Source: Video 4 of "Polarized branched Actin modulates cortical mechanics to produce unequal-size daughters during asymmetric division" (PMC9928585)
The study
The authors alter branched Actin at the poles of dividing sensory organ precursor (SOP) cells in the pupal notum, which divide into an anterior PIIB and a posterior PIIA daughter, and measure daughter-cell size.

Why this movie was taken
To change a pole late in division, using a light switch. One SOP expresses GBP-mCherry-LOV (red; its GBP part binds GFP), WAVE-GFP (green; WAVE is a regulator of Arp2/3, which makes branched Actin) and unlabelled PDZ-Pon (Pon marks the anterior cortex). Blue light lets LOV bind PDZ and is meant to bring WAVE to PDZ-Pon. SiR-DNA (white) shows DNA, to stage mitosis. Left: red; middle: green (empty in the first frame); right: red plus SiR-DNA. The whole cell is lit in late anaphase; 00:00 should be the start of illumination, as in the matching figure. Clock -03:39 to 08:10, apparently min:s. White outlines are drawn on. Scale bar 5 µm. Anterior is not labelled.

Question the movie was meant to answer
Does light-targeting WAVE in late anaphase affect the relative sizes of the two daughters, and if so how?

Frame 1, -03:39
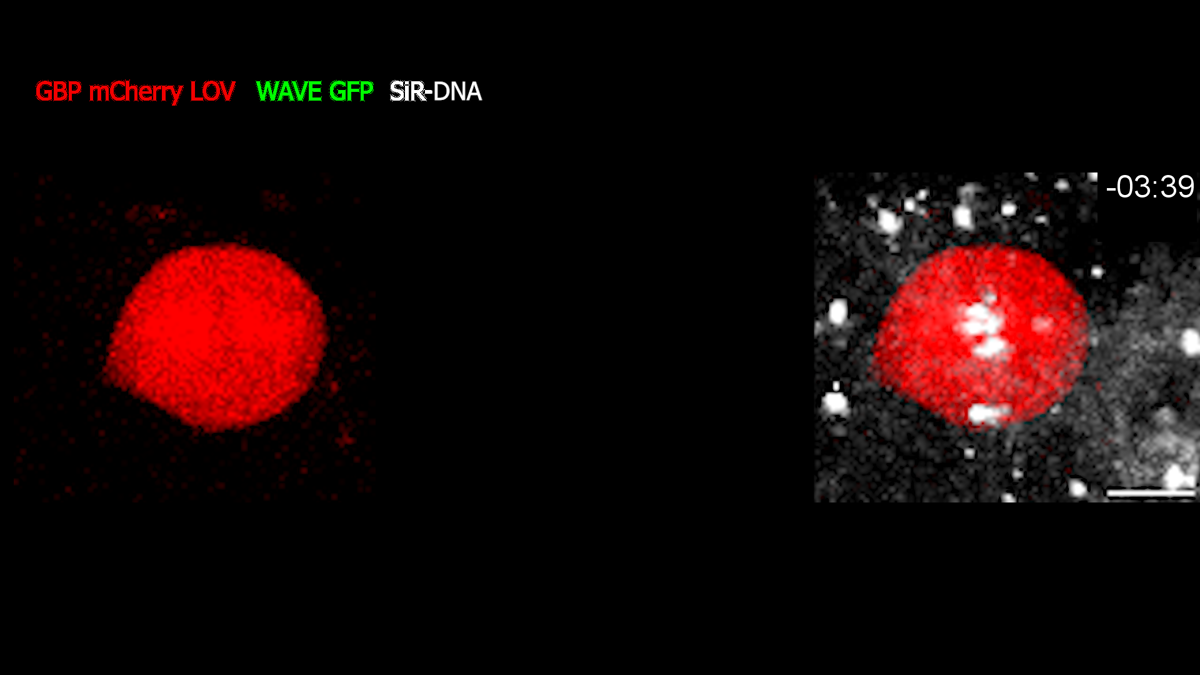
The sensory organ precursor is in mitosis, before its poles have been manipulated. It has rounded up to about 10-12 µm, and its SiR-DNA is gathered in a patchy central band, most consistent with a metaphase plate seen edge-on. No separated chromosome sets are visible, so anaphase has probably not begun. The band suggests a spindle lying roughly across it, but which future pole is anterior cannot be told yet.

Normally this cell polarises its cortex, with Pon and Numb at the anterior, and divides into an anterior PIIB and a posterior PIIA that differ in fate and size. Final size depends on where the furrow forms and on how each pole's cortex resists or yields to pressure as the cell constricts. Branched Actin, nucleated by Arp2/3 downstream of WAVE, could alter that balance.

GBP-mCherry-LOV fills the cytoplasm with no cortical crescent, as expected if LOV is still closed and not binding PDZ-Pon. The empty WAVE-GFP panel does not mean WAVE is absent: exciting GFP needs blue light, which would trip the switch, so it was probably not imaged. Lighting the cell in late anaphase will test whether extra WAVE at the Pon-marked pole can still change daughter size once division is under way.

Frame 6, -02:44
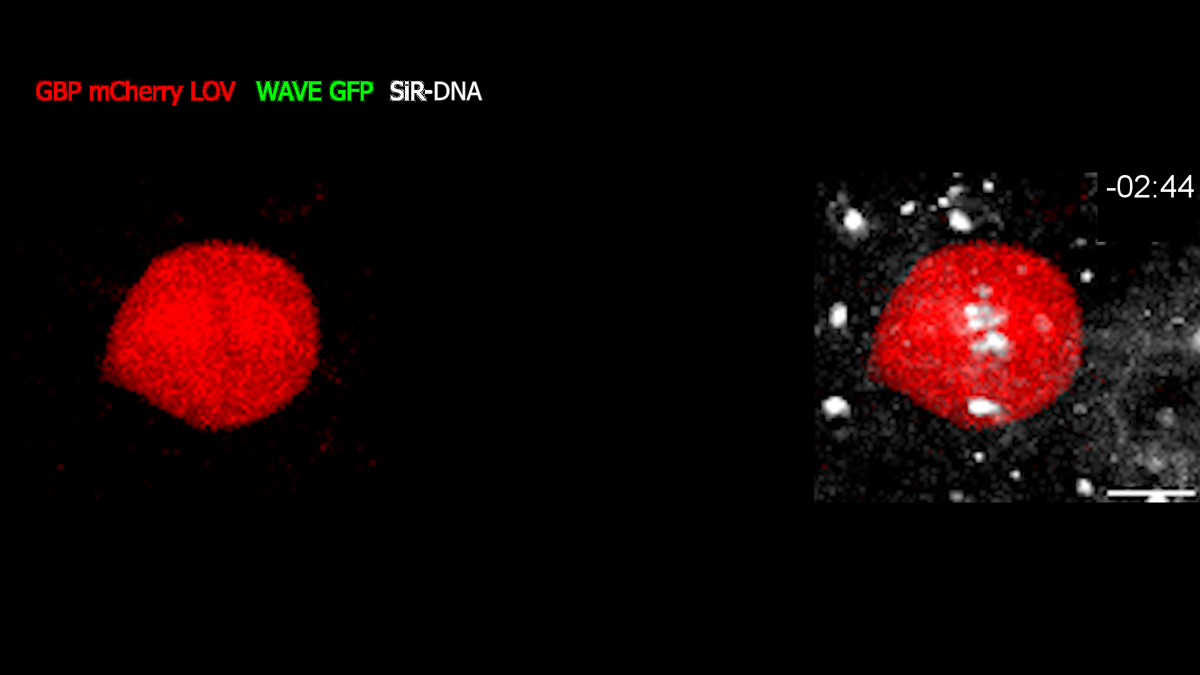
The sensory organ precursor is still holding its chromosomes at metaphase. Over these 55 seconds the central SiR-DNA band neither splits nor moves toward a pole, and the cell stays round with no elongation or furrow. If light is to arrive in late anaphase at 00:00, sister separation should begin soon.

A thin strip depleted of GBP-mCherry-LOV now stands out along the DNA band, with somewhat brighter cytoplasm on either side. Packed chromosomes probably exclude the protein, while the flanking zones may be the two half-spindles. This strengthens the reading of an edge-on plate with the spindle lying across it. The separate SiR-DNA spot at the cell margin resembles the puncta outside the cell and changes shape independently of the plate, so it is probably not a chromosome.

GBP-mCherry-LOV still forms no cortical crescent, consistent with the switch remaining off, so this interval is an unperturbed baseline.

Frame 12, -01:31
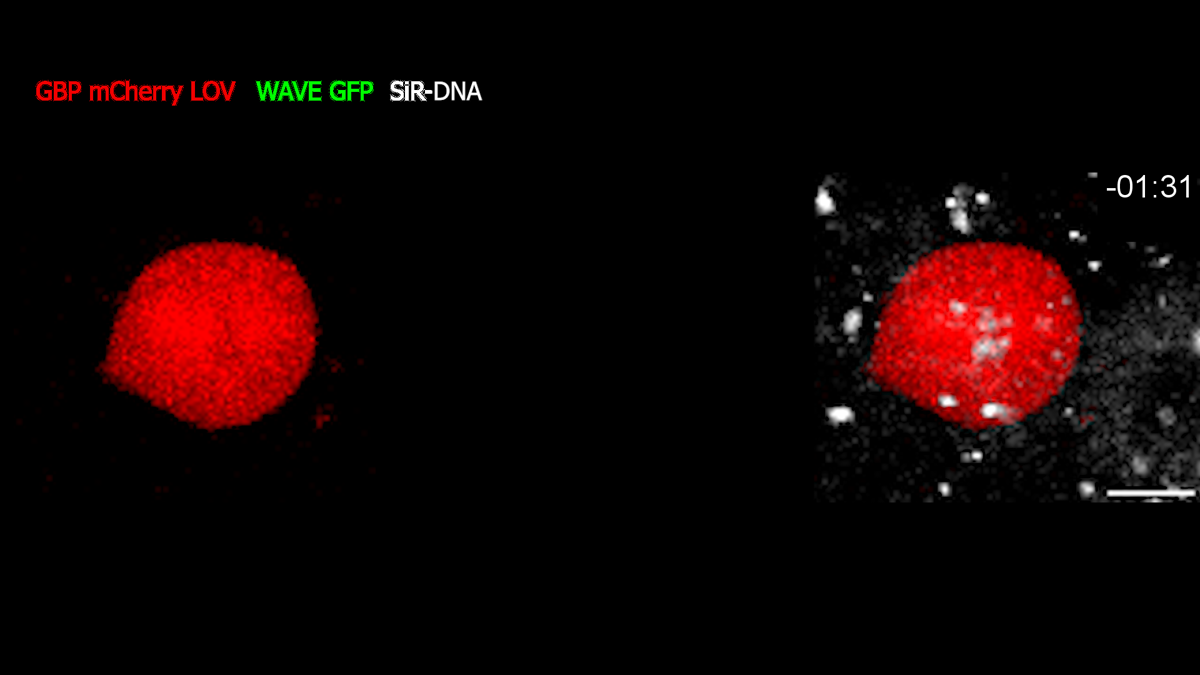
The sensory organ precursor still keeps most of its chromosomes at the metaphase plate, possibly on the verge of anaphase. The SiR-DNA band holds its central position until -01:50. By -01:31 it is fainter and more broken, and one small piece lies about 1.5-2 µm to one side, but no matching set has moved the other way. This could be the first sister separation, but a drifting punctum or a slight focus change would look similar. General bleaching is less likely, since SiR-DNA puncta elsewhere stay bright.

The cell neither elongates nor furrows, so the spindle has not begun visibly stretching it. With illumination due in late anaphase, separation has only about 90 seconds to progress.

The SiR-DNA spot at the cell margin has split in two while the plate stayed put, supporting the view that it is not a chromosome. GBP-mCherry-LOV remains cytoplasmic without a crescent, so the cell still shows no sign of recruitment to PDZ-Pon.

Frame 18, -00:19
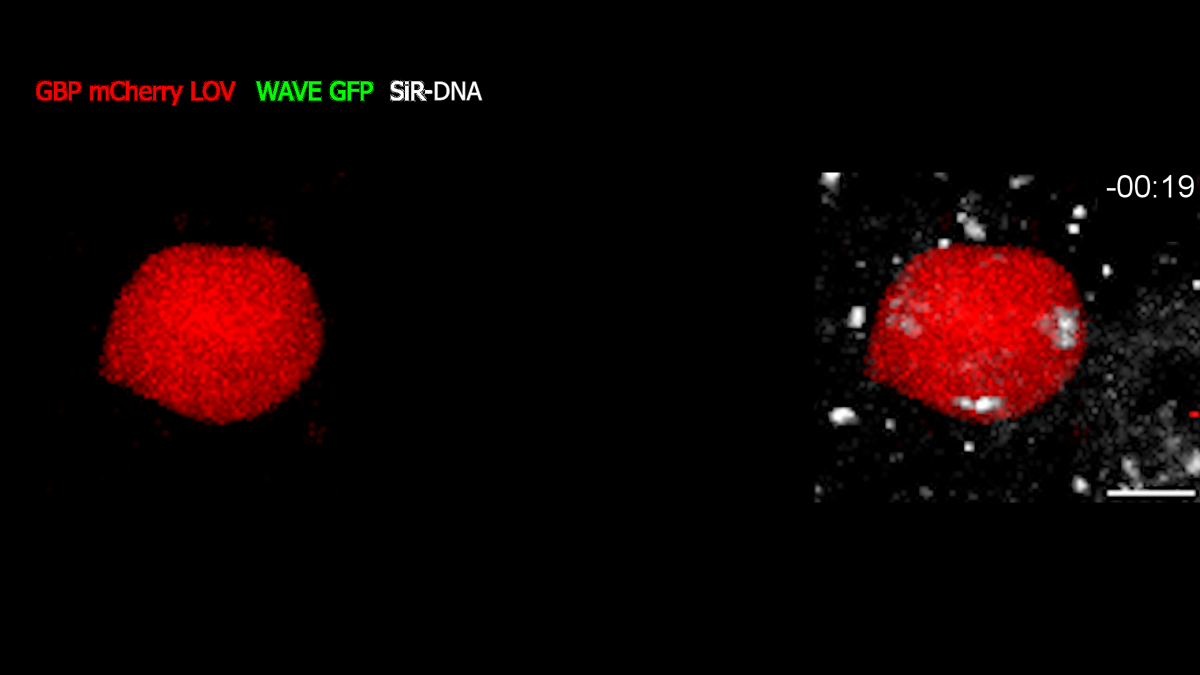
The sensory organ precursor has gone through anaphase. Its plate first resolves into two paired SiR-DNA groups at about -01:13, so the lone piece at -01:31 was not clear evidence of sister separation. The groups then move apart in opposite directions, from roughly 2 µm to 4, 6 and finally 9 µm, confirming the spindle axis across the plate. Cohesin cleavage would release the sisters; shortening kinetochore fibres and a lengthening spindle probably carry them, though neither is labelled.

Both sets now lie close to opposite poles, consistent with late anaphase. The cell is only slightly longer along this axis and slightly narrower across it. Its flattened upper side could be the first sign of equatorial contraction, but there is no clear furrow. GBP-mCherry-LOV loses its plate-shaped gap and is brightest between the sets, probably around the central spindle.

No GBP-mCherry-LOV crescent has formed, so illumination should begin with chromosomes separated but the daughters' sizes still undecided. Which pole is anterior remains unknown.

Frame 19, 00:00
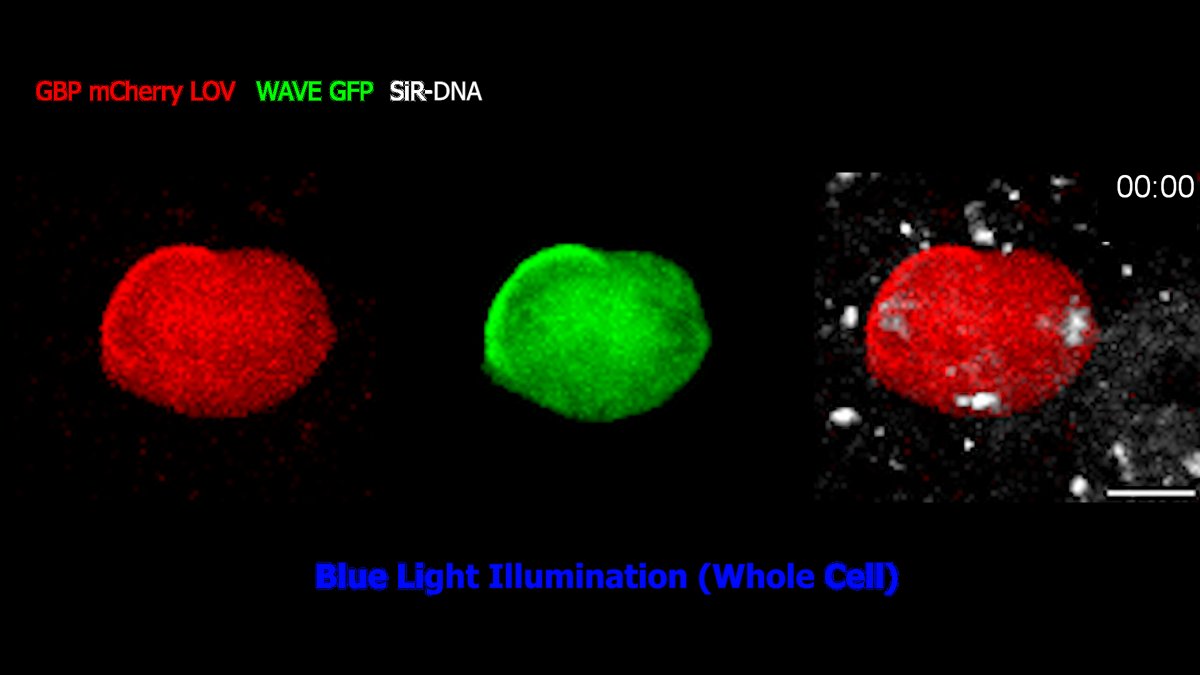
The light switch has engaged just as the sensory organ precursor begins cytokinesis. GBP-mCherry-LOV, cortically unenriched 19 seconds earlier, now forms a faint rim around one pole, and WAVE-GFP forms a stronger crescent there. Blue light probably opened LOV, letting it dock on PDZ-Pon with WAVE attached through GBP. Such speed is plausible, since LOV opens quickly and the complex need only diffuse a few micrometres. WAVE-GFP has no pre-light image, so some enrichment may be older, but the matching new LOV rim argues for recruitment. Much of both proteins remains cytoplasmic.

Because Pon marks the anterior cortex, the crescent-bearing half is probably the future PIIB. The crescent ends near a shallow notch, the first clear furrow, so far only on one side. The cell has lengthened slightly, with its chromosome sets still near the poles. Furrowing probably started independently of WAVE recruitment, since that side was already flattening. Any extra branched Actin, not shown here, would act while the daughters still share cytoplasm.

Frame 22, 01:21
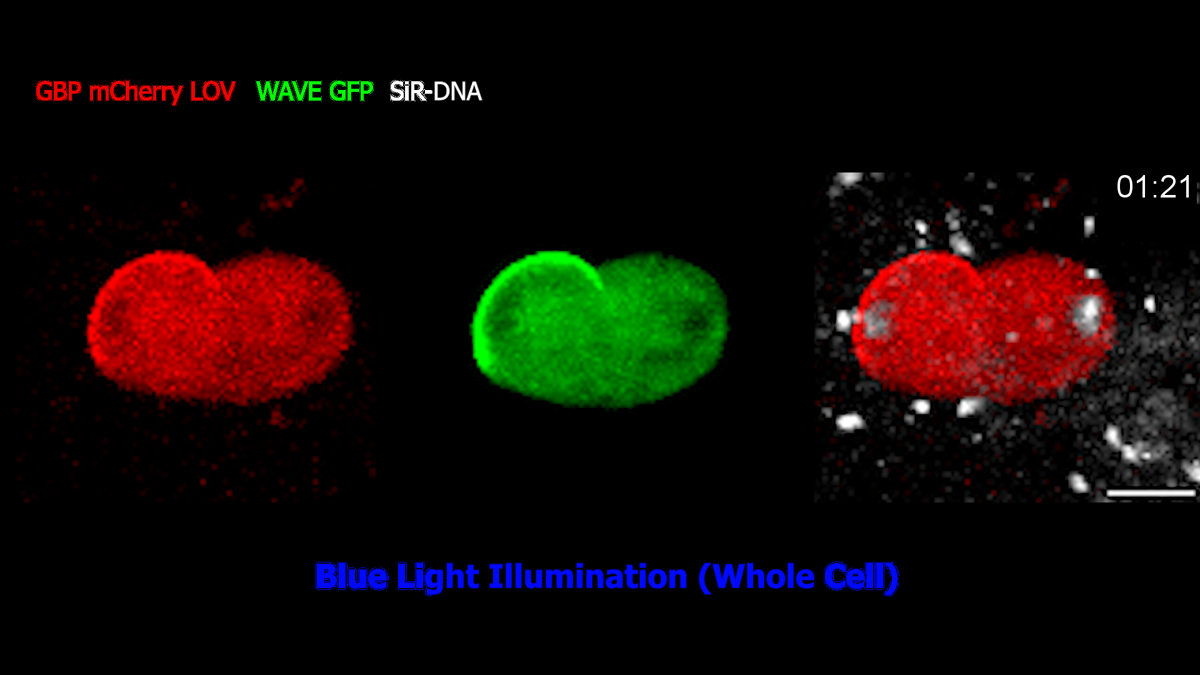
The sensory organ precursor is driving cytokinesis forward while its probable anterior pole keeps recruiting WAVE. WAVE-GFP stands out more sharply at that cortex, and its crescent now follows the membrane down one flank of the furrow, as the cytoplasmic signal dims. Continued capture by PDZ-Pon probably contributes; bleaching may dim the cytoplasm too, but alone would not sharpen the crescent. GBP-mCherry-LOV shows a weaker matching rim.

The cell stretches from about 13 to 15 µm and narrows as actomyosin, not labelled here, probably pinches its equator. The furrow deepens only on the side bearing the crescent, while the opposite side remains smooth. Because that side was already flattening before light, WAVE need not explain this bias.

The chromosome sets move about 2 µm farther apart, each now lying in a small region that partly excludes WAVE-GFP. Both halves are similar in length, but with one-sided, incomplete furrowing, daughter sizes remain unsettled.

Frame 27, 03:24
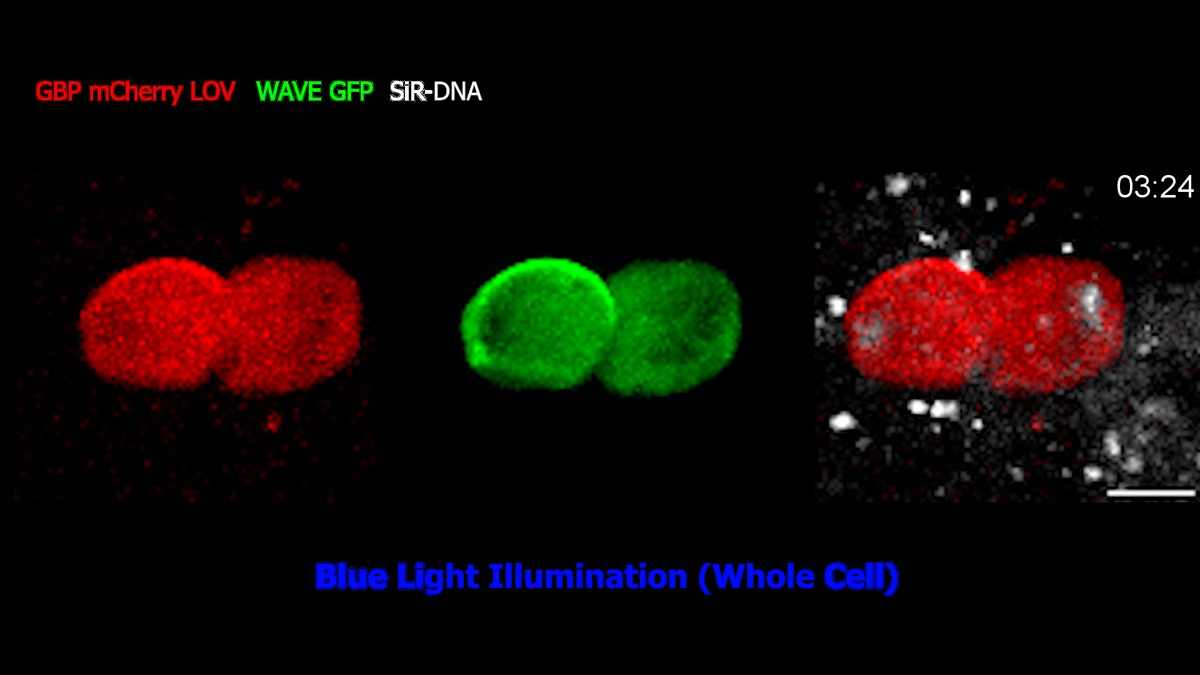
The dividing precursor has become two rounded daughters, with cytokinesis well advanced in this plane. A boundary between the halves shows by 02:02, while the far flank is barely indented; that flank folds in only by 02:43 to 03:24, and then reaches the same depth as the crescent side, about 1.2 µm. The contractile ring therefore probably ingressed first, not exclusively, from the crescent side, the bias already present before light.

WAVE-GFP now extends along the new interface, almost encircling the probable PIIB, while the original polar crescent becomes patchier and weaker. PDZ-Pon may spread onto this membrane or be carried in with it, but the two apposed membranes cannot be resolved. WAVE-GFP and GBP-mCherry-LOV inside this daughter stay roughly 15-20% higher than in its sister, with a sharp edge at the interface from 02:02. Most of this difference was present by 01:21, when the neck was still about 7.5 µm wide and soluble protein should mix, so it does not show that exchange is restricted. Labelled cortex just out of focus, or protein loosely held near PDZ-Pon, could also produce it. Abscission is not shown.

The SiR-DNA masses grow slightly fainter, probably decondensing into nuclei. The daughters match to within about 10% in area. PIIB is normally the smaller daughter, and in the study's unmanipulated SOP the anterior profile is already about 0.6 of its sister's at a similar depth of furrowing. The missing asymmetry could reflect WAVE recruitment, but one plane cannot measure volume.

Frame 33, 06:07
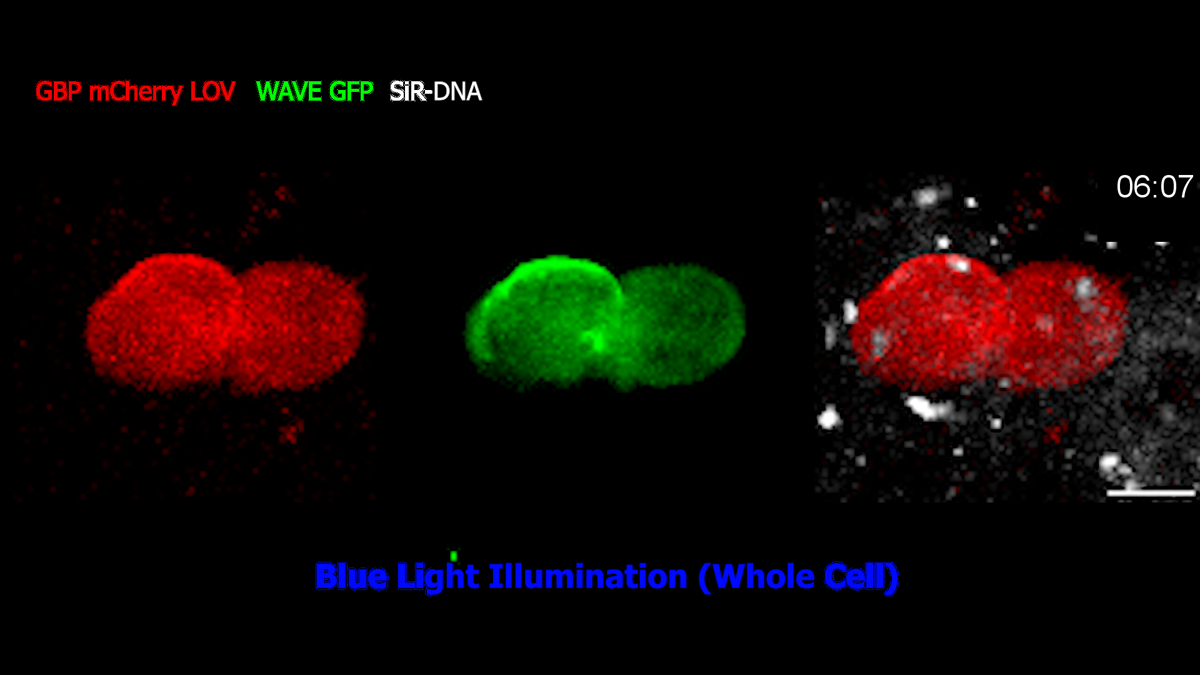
The two daughters are settling against each other, with no visible sign that the probable PIIB is shrinking back to its usual smaller size. Its profile holds at about 50-52 µm² while its sister's contracts from about 54 to 48 µm², so it moves from slightly smaller or equal to perhaps slightly larger, with lengths of about 8.4 and 7.5 µm. The difference is close to what focus and edge definition can produce. The far notch becomes shallower as that edge of the cell dims. The new contact may be broadening as furrow contraction gives way to adhesion, although a daughter tilting through the plane could look similar.

WAVE-GFP no longer nearly encircles this daughter. It remains strong on the flank that furrowed first, but at the outer pole it has weakened to a patchy arc lying almost 1 µm inside the cell edge. The membrane may have bulged past WAVE-marked cortex, or the polar cap may have tilted. The sharp line along the interface also blurs and, from about 05:26, gives way to a patch near the side that closed last, bright by 06:07. It may be WAVE or PDZ-Pon gathering near a midbody or on the young contact, where an Arp2/3-dependent, Actin-rich structure is known in SOP daughters (PMC3904817); neither is labelled here. WAVE inside the probable PIIB stays higher, but the edge between the daughters softens into a gradient, so this does not reveal how freely they exchange cytoplasm.

The SiR-DNA masses keep fading at the far sides, consistent with continuing decondensation, bleaching or focus drift.

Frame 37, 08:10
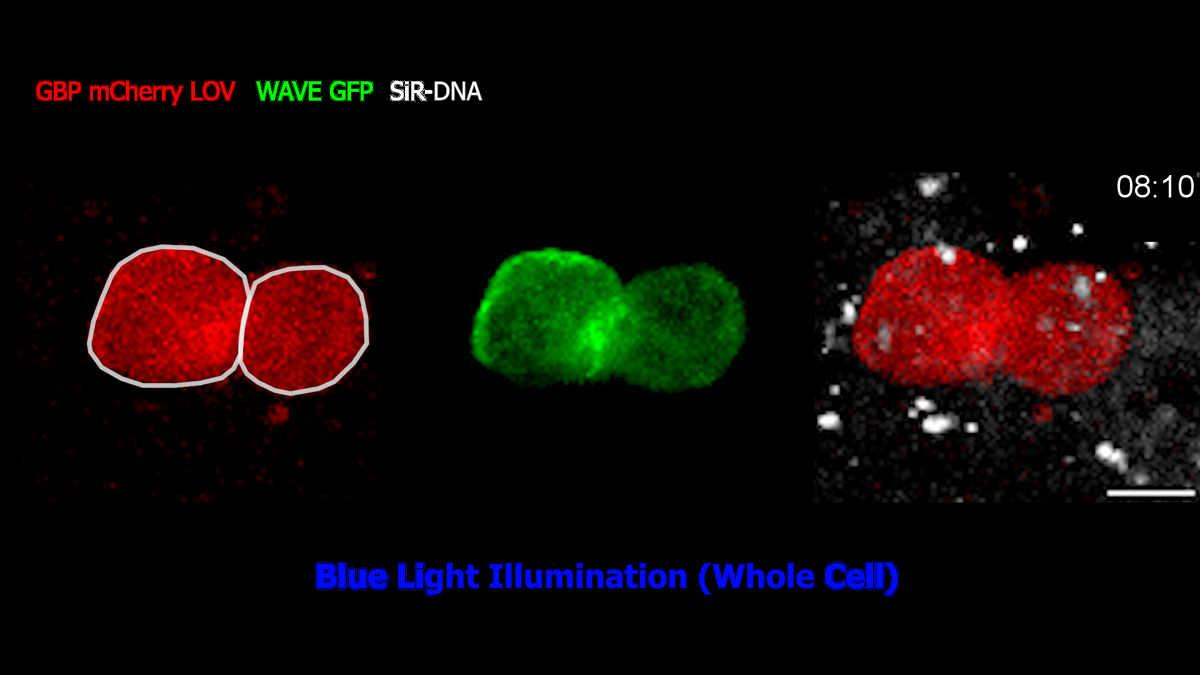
The division is ending with the crescent-bearing daughter, the probable PIIB, larger than its sister, opposite to the usual SOP outcome. The drawn outlines measure about 9 by 8 µm against 7 by 7 µm, roughly 40% more area in this plane; the GBP-mCherry-LOV signal itself gives nearer 25-30%. Over these two minutes the probable PIIB's profile expands from about 52 to 60 µm² while its sister's hardly changes. In the study's unmanipulated SOP the anterior daughter instead ends near 0.55 of its sister's area. This fits WAVE recruited in late anaphase still biasing daughter size, perhaps because extra branched Actin makes that pole's cortex yield or expand as the furrow closes; in a worm neuroblast, cortical WAVE and Arp2/3 enlarge the daughter that inherits them (PMC8885824). Anterior identity is inferred, and one cell without volume or an unlit control cannot prove it.

The notch on the first-furrowed flank deepens as both daughters round up, while the last-closing notch changes little. Since the visible total area grows without the sister shrinking, part of the late expansion is probably flattening or tilt into the plane, rather than cytoplasm moving between daughters.

WAVE-GFP spreads from its patch along the contact, mostly on the probable PIIB side, while the bright flank of its crescent fades by about a quarter and the pole keeps a thin rim. GBP-mCherry-LOV gathers at the contact too, but GBP binds GFP directly, so this overlap alone cannot show docking on PDZ-Pon. WAVE may be supporting the new junction.

